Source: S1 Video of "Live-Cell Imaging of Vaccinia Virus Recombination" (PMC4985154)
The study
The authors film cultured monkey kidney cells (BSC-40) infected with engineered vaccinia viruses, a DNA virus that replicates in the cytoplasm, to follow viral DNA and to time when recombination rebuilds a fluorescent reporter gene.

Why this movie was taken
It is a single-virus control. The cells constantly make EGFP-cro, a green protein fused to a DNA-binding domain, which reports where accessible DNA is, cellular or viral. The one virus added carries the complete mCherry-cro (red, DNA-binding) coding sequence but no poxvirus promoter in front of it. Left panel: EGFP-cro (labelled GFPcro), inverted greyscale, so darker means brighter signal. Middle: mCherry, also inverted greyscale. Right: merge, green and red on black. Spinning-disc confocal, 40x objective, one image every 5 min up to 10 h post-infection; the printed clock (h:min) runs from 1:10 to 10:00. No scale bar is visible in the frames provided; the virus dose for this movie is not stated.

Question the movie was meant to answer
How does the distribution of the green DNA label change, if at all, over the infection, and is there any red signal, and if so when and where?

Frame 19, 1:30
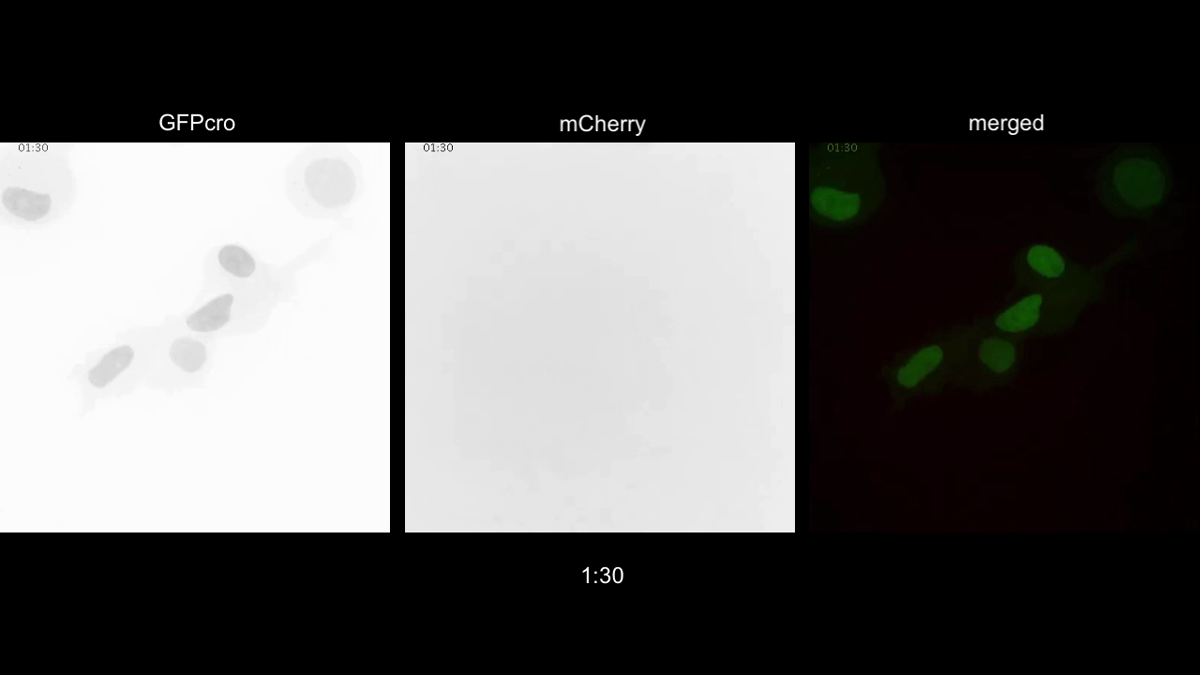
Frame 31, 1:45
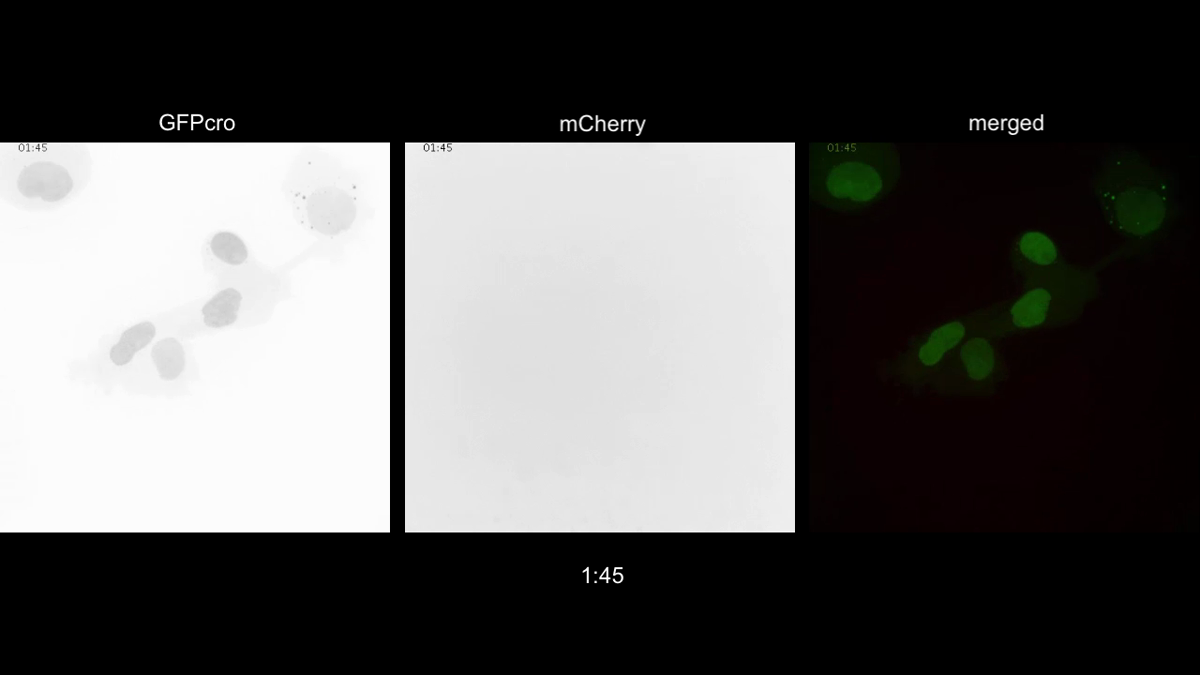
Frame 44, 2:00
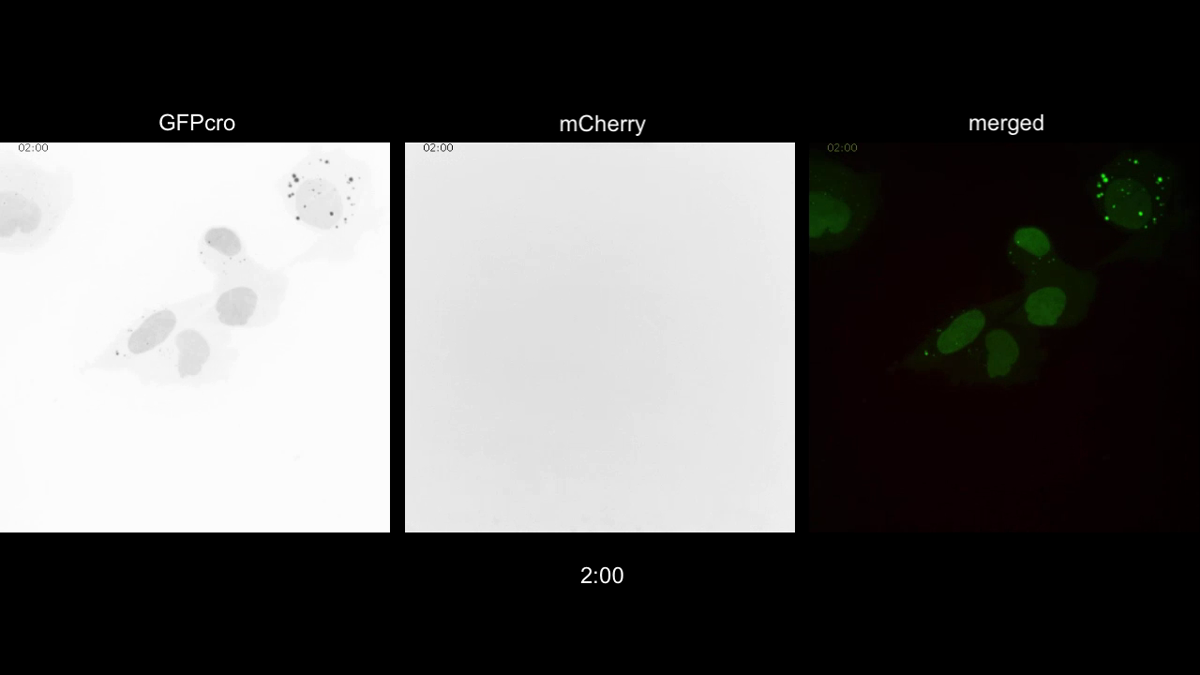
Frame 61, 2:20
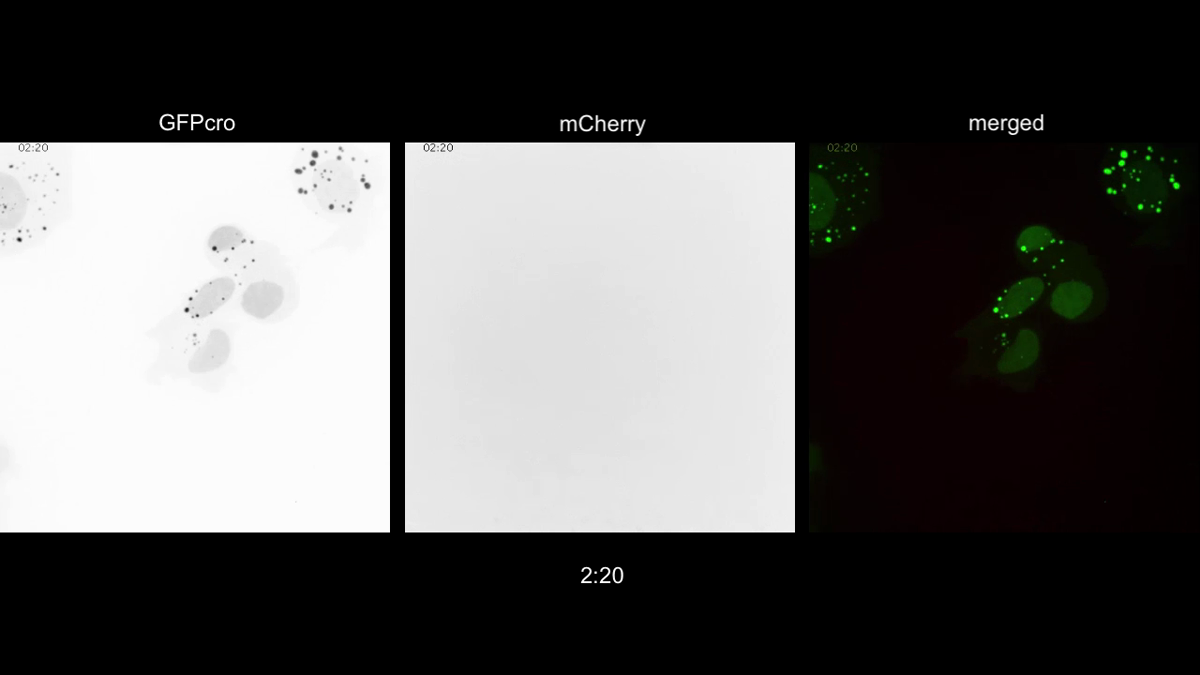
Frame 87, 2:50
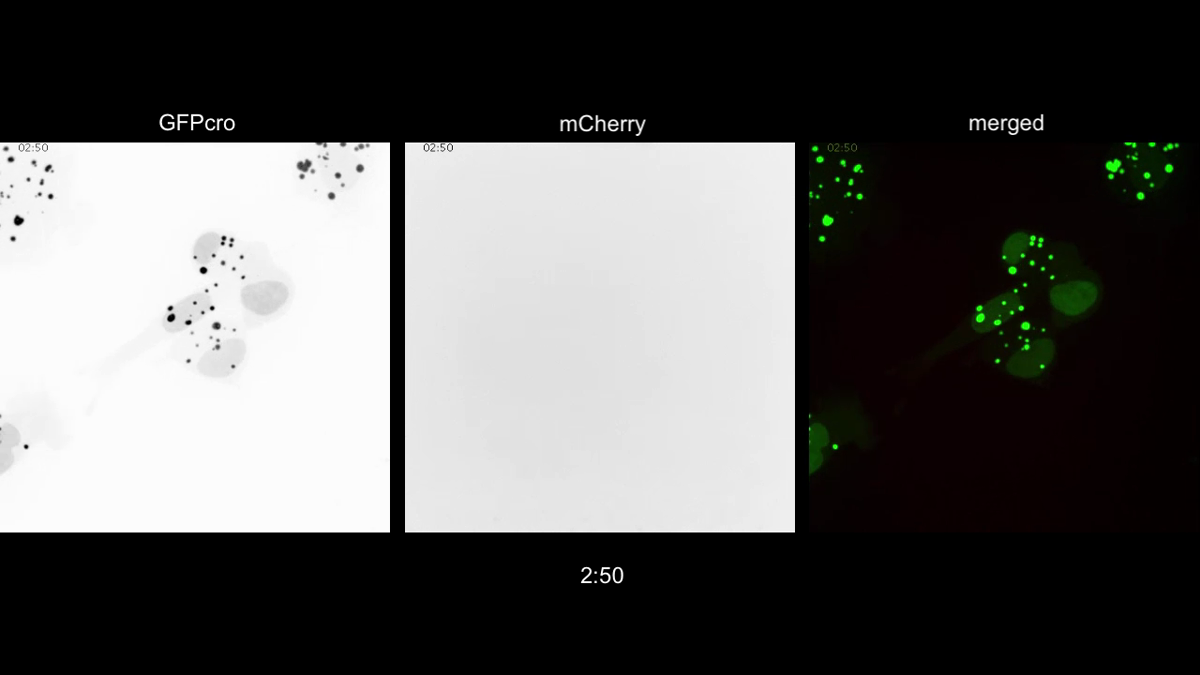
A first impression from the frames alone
Viral DNA sites switch on nearly together within a cell but at very different times between cells. In the isolated cell, EGFP-cro goes from a few very faint specks to about ten separate puncta in one 5 min interval (by 1:45). The indented cell makes a similar jump at 2:05-2:10, and the cluster cells follow in stagger, the fourth cell only after about 2:55-3:10. If each genome uncoated and began replicating independently, onsets within a cell should spread out as they do between cells. Early viral proteins made from all cores are known to act in trans on uncoating and replication, so a cell-wide threshold could release many genomes at once. This is inference: a detection threshold, synchronous entry or movement into focus could also give a burst.

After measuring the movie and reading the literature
Viral DNA dots partly share a cell's clock
In two of three vaccinia movies measured, dots of viral DNA in the same cell came up closer together in time than dots in different cells, but only 11 of 20 cells brought up most of their dots within 30 minutes and the cause is untested.

What could not be tested comes first. These movies have one plane, 5 min steps and no label for viral cores, and nothing was blocked or dosed. I did not follow individual dots or vary my hand-placed cell positions. So cause is open.

Vaccinia copies its DNA in the cytoplasm, and a green DNA-binding protein marks each site. The first reader saw many sites appear almost together within a cell and at different times in different cells, and suggested a cell-wide release of genomes.

The step in the isolated cell is there: dots above a low threshold go 3 to 9 between 1:40 and 1:45. It is the beginning of a ramp, since dots above 12 units rise from 1 at 1:40 to 22 at 2:15, and the ten brightest brighten gradually. The indented cell ramps from 2:05 to 2:25. Cluster cells B and C are broad, and the fourth cell shows one dot from 3:20.

Across three movies, 11 of 20 cells brought up the middle 80% of their dots within 30 min: 3 of 6 in S1, 6 of 7 in S4, 2 of 7 in S2. Onsets cluster by cell in S1 (intraclass correlation 0.67-0.76; 0.55-0.57 without a cell entering the field) and S4 (0.69-0.71), each with permutation p<0.001, but not significantly in S2 (0.02-0.15, p 0.06-0.37). S2 is a weak negative because bright nuclei spoil the lower thresholds.

Binding at 4 C for 1 h before warming should align entry, so gaps between cells probably arise later; that is inference. Differences in cell state would explain the clustering with each genome acting alone. Shared viral products would too, and predict earlier onset with more genomes. Correlations in S1 lean that way, others lean against, and none is significant. A parallel rise in brightness was seen in the isolated cell but not in the two S4 boxes checked, where measurement was poor. Steady nuclear sharpness argues against focus in the isolated cell only, and that cell did change outline at 1:40.

The source paper gives onset as 1-3 h and sets time zero per cell. Figs 2, 3 and 6 do not plot within-cell onset; Fig 1 and S2 Fig were not opened. The nearest opened paper, PMC11347022, reports dose-dependent start times and cooperativity with whole-cell reporters; the group's 2010 study was unavailable. What remains new is the within-cell comparison, found in 2 of 3 movies. Tracking dots in three dimensions each minute, at several doses, would decide.

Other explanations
1. Cell state alone, genomes independent given the cell: 40%. Fits clustering without cross-talk. Nothing here measures it.

2. Detection and optics: parallel growth crossing a camera limit, with gaps between cells from EGFP-cro level, depth or display scaling: 25%. For: faint precursors and smooth ramps, single plane. Against: clustering stays at three thresholds in S1 and S4. EGFP-cro level was not tested.

3. Shared viral early products or a dose threshold (the reader's reading): 15%. For: dose changes start time in PMC11347022; D, with only 1-2 dots, is among the latest cells; rho between dot number and onset is negative at all thresholds in S1 (-0.35 to -0.64) and at two of three in S4. Against: no correlation is significant (lowest p 0.09, S4), and it is positive in S4 at threshold 8 and in S2 at thresholds 15 and 30.

4. Chance or wrong assignment of dots to cells: 12%. For: S2, hand-placed anchors. Against: p<0.001 in S1 and S4.

5. Focus or spreading: 8%. For: outline growth at 1:40 in the isolated cell. Against: steady nuclear sharpness there. Not tested in other cells.

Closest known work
Nearest opened: PMC11347022 (passages read). Same: vaccinia start time varies between cells, depends on dose, and its spread falls with dose, read as cooperativity between virions. Differs: whole-cell early and late reporters, no individual DNA sites. What is left as new is only the within-cell versus between-cell comparison of site onset, positive in 2 of 3 movies.
PMC4985154 (source, opened): same movies, 1-3 h range and per-cell time zero; no within-cell comparison found.
PMC2820930 (Lin and Evans 2010): not in the open collection; the likeliest earlier report, unchecked.
PMC12453400, PMC5437729, PMC5788924: openings only from search; early expression before uncoating, ATR in replication, proteasome in uncoating.

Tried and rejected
One 5 min burst as the whole event: rejected in the isolated and indented cells, which ramp over 20-25 min. Cell E alone creating the S1 effect: rejected, ICC 0.55-0.57 without it. Focus loss in the isolated cell: not supported, though its outline changed. Dot number predicting onset: no significant correlation, low power. Parallel growth in S4 by ranked brightness: not shown. S2 low-threshold counts are unreliable: negative baselines and false onsets at about 1:15. UR in S4 was left out because drawn arrows cover it. First S4 clock read failed and was redone.

